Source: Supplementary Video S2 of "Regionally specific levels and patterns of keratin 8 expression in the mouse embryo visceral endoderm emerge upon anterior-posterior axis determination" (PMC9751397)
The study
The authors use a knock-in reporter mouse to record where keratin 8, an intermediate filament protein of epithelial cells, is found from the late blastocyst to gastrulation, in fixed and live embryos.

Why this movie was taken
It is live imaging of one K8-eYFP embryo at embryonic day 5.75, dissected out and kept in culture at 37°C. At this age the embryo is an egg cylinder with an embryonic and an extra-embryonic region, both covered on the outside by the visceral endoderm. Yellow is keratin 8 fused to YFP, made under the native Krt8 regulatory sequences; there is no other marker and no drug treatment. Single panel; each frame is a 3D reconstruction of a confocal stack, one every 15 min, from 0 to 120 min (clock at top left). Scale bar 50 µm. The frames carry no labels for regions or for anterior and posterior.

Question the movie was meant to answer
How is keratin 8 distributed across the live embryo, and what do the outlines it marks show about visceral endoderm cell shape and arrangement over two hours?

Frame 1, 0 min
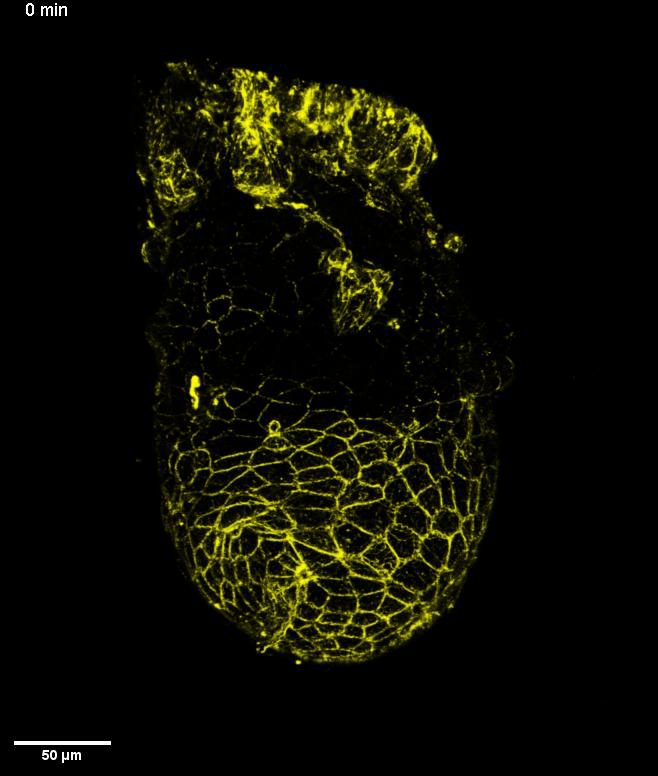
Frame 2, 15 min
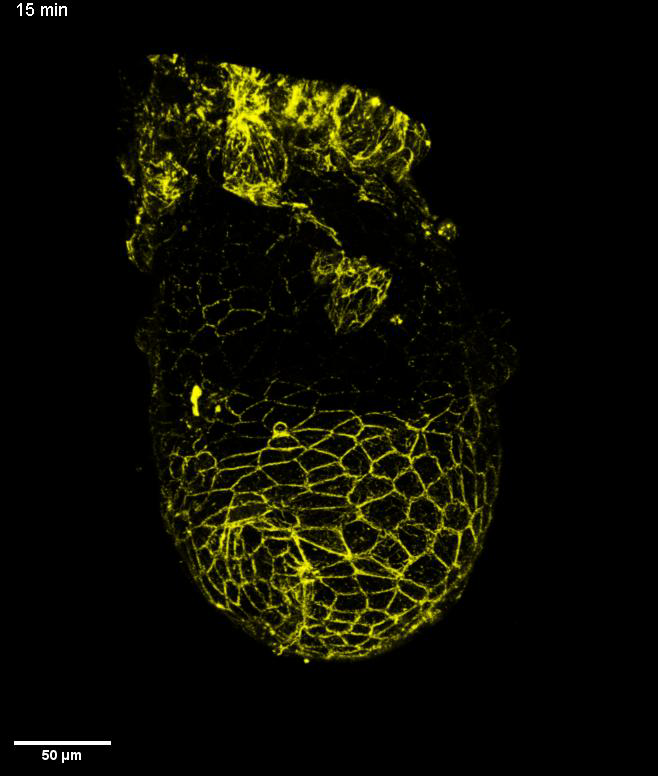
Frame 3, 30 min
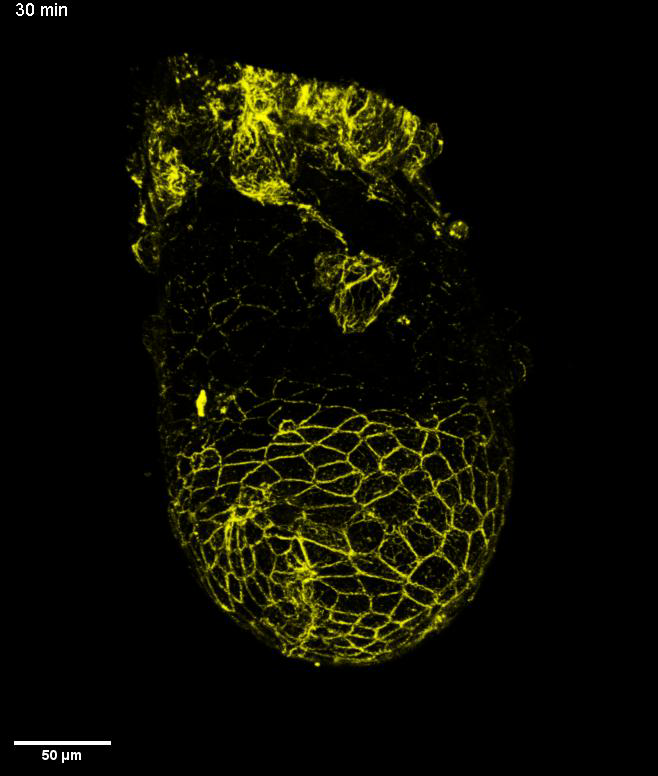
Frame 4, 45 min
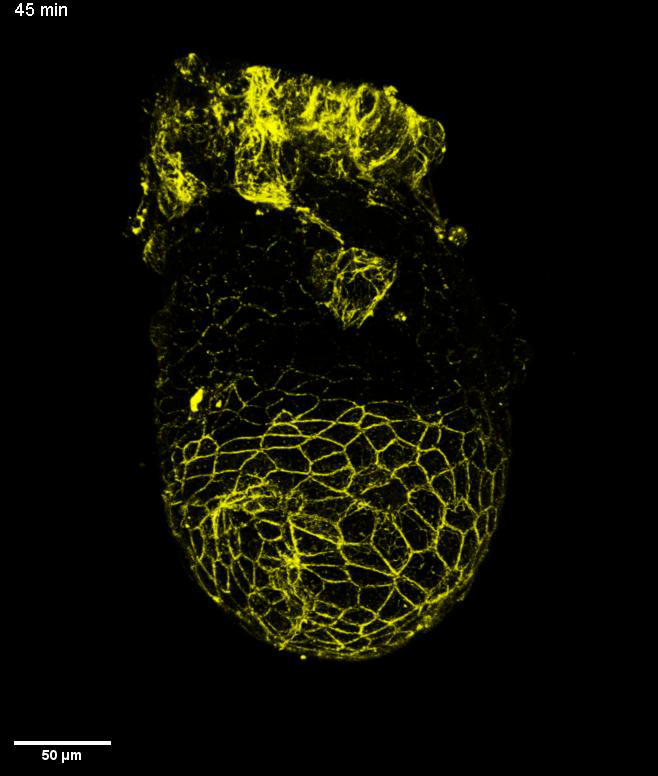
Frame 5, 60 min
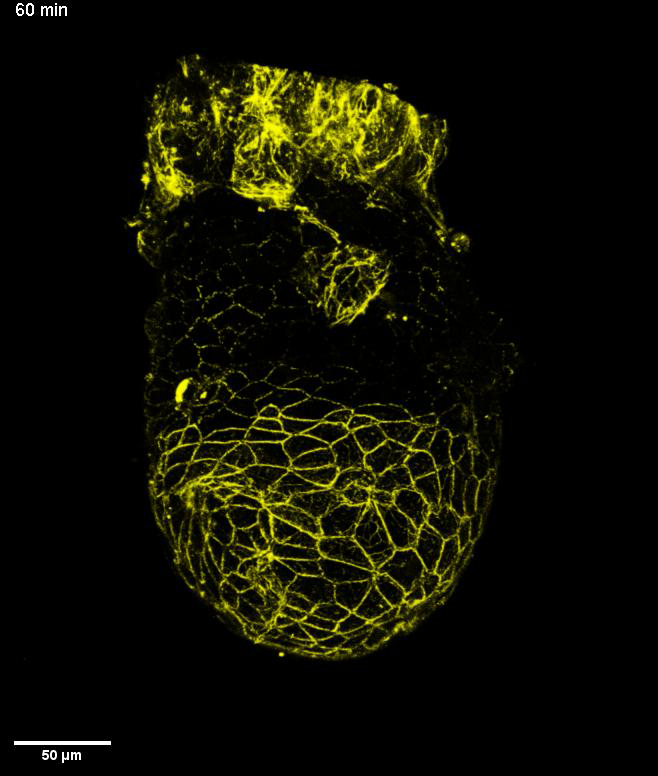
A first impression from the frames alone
Non-sheet cells convert short, tangled, punctate keratin into long aligned bundles over the same two hours, while visceral endoderm borders barely change. Seen: at 0 min the proximal cells hold puncta, short tangles and separate thick arcs. By 105-120 min they hold long continuous filaments, and the isolated cell goes from a fine mesh to near-parallel bundles. The notes measured about a 1.5-fold rise in total signal here, against under 10% in the embryonic half. Known: keratin networks turn over by peripheral nucleation, inward transport and bundling, and desmosomes can stabilise anchored filaments. Inference: two keratin pools in one embryo may have different dynamics, and the parallel change in detached and attached cells suggests a shared cell type or a shared response such as recovery from dissection or adaptation to culture. If the cause is culture, fixed and live patterns of keratin 8 in this region would not be equivalent.

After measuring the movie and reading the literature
One stray cell lengthens and its keratin aligns
In one live mouse embryo, a single bright cell (or small clump) on the surface grew longer over two hours and its keratin mesh became parallel cables, mostly as much as its change of outline would predict, while the bright tissue at the top became fuller but not more aligned.

What could not be tested comes first: there are no raw stacks, no membrane or lineage marker, no freshly fixed control and no second embryo, so cause and cell identity are open.

Keratin filaments in epithelial cells are constantly assembled and bundled. The first reader saw loose and proximal cells of a live E5.75 mouse embryo turn tangled keratin 8 into long parallel bundles while the visceral endoderm hardly changed. This holds for 1 of 1 isolated cells (or a small clump) and not, as stated, for the proximal tissue.

The isolated cell starts as an open mesh and ends with thick parallel bundles along its sides. Alignment climbs from 0.12 to 0.56, and a fixed disc moved around the cell gives non-overlapping ranges early and late. Its visible area and signal rise about 1.8-fold. Skeleton segment length does not rise, so lengthening rests on the line measure.

The proximal tissue becomes brighter (+52%, plateau by 60-90 min) and its share of long straight signal rises from 0.33 to 0.40. But only 11 of 21 tiles gain alignment and spots hardly decrease. The endoderm gains as much: 22 of 35 tiles rise. The proximal brightening is patchy, and tissue coming into view is not excluded. Steady debris and neighbouring borders argue against a change of gain.

A decisive check changed my reading. The keratin outline of the isolated cell lengthens along the bundle axis from 63 to 109 px and stays about 75-80 px across. Stretching earlier images passively to the final outline predicts alignment of 0.48-0.52, against 0.56 observed. My earlier claim that outline change was insufficient was wrong, because it ignored a change of long axis. The outline is defined by keratin, so which leads is unknown, and a rolling cell could give part of the effect.

The best reading is therefore an elongating stray cell whose keratin mostly follows its shape. A shared response of all non-sheet cells is not supported. Recovery right after dissection is less likely, since embryos rested one hour at 37°C; slower adaptation is untested.

The paper prints this embryo in Supplementary Figure S2A without comment; Figure S1 does not show the experiment. Fixed E5.5 embryos already have thick bundles in extra-embryonic ectoderm. Other movies cannot test it. Filament elongation and bundling are known from the same reporter mouse, from HaCaT cells and migrating keratinocytes. What is left is one new example of known behaviour, of low interest.

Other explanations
1. Roll, tilt or depth change shows another face of the isolated cell. For: single view, 3 or 5 µm z-step in Methods, across-axis width slightly falls (80 to 75 px), and visible signal rises 1.8-fold. Against: the change is progressive and nearby strand and debris stay nearly put. Not excluded, about 25%.

2. Active keratin rearrangement beyond shape change. For: observed slightly above passive prediction (0.558 versus 0.48-0.52); visible signal up 1.8-fold. Against: the gap is small and absent to frame 8 from a frame-2 start (0.492 versus 0.492). About 15% as a separate effect.

3. Proximal brightening is tissue entering the view or depth change rather than keratin gain. For: patchy, starts in dim tiles, brightest pixels unchanged, oblique top edge. Against: registration shifts 10 px or less, adjacent endoderm patch steady. About 50%.

4. Shared response of all non-sheet cells (first reader). Against: proximal alignment flat and its signal plateaus while the isolated cell aligns to the end; 1 cell cannot stand for a class. About 10%.

5. Recovery from dissection or adaptation to culture. Embryos rested 1 h at 37°C before imaging, so immediate recovery is less likely. No control; about 20% as a contributor.

6. Keratin rebuilding after division: no nuclear marker, about 10%.

7. Global gain or saturation: argued against by references, under 5%.

Rivals overlap and do not sum to 1.

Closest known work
Nearest opened: PMC4355630 (passages). Same K8-YFP mouse, live; dots elongate and fuse into filaments and a network in preimplantation trophectoderm. Same reporter and process; differs in stage and in showing no elongating isolated cell.

PMC7010626 (opened, passages): K8-YFP embryos and HaCaT; filaments elongate and merge into stable bundles at desmosomes.

PMC7067805 (opened, passages): migrating, elongated keratinocytes with keratin bundles along the retracting part and network cycling.

PMC13558057 (opened, passages): slow keratin bundling in stretched epithelia, star-shaped arrays.

PMC8982622 (Nahaboo 2022): tried, not in the open collection. The source paper cites it for K8 mesh formation in extra-embryonic mesoderm; unchecked.

Left as new: only one example, in one post-implantation embryo, of a loose keratin-rich cell whose network aligns as its outline lengthens.

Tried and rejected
- My first passive-stretch argument (about 2-fold stretch needed versus aspect ratio 1.27 to 1.46) is withdrawn: the early and late long axes differ, the true relative stretch to frame 9 is 1.86 from frame 1 and passive prediction is 0.483.
- The 'core' mask without lobe in a check failed (frame 9 area fell to 1520 px and other frames were unchanged); discarded, so the lobe's influence on the outline is untested.
- Skeleton segment length: no rise in either region, even in the isolated cell, so insensitive.
- Proximal puncta loss and tile alignment: not found.
- Global gain or saturation: references steady.
- Videos 5 and 6 as replication: too coarse; brightness varies with background.
- First isolated-cell mask clipped; enlarged in a check. First line-opening run failed for a missing library.

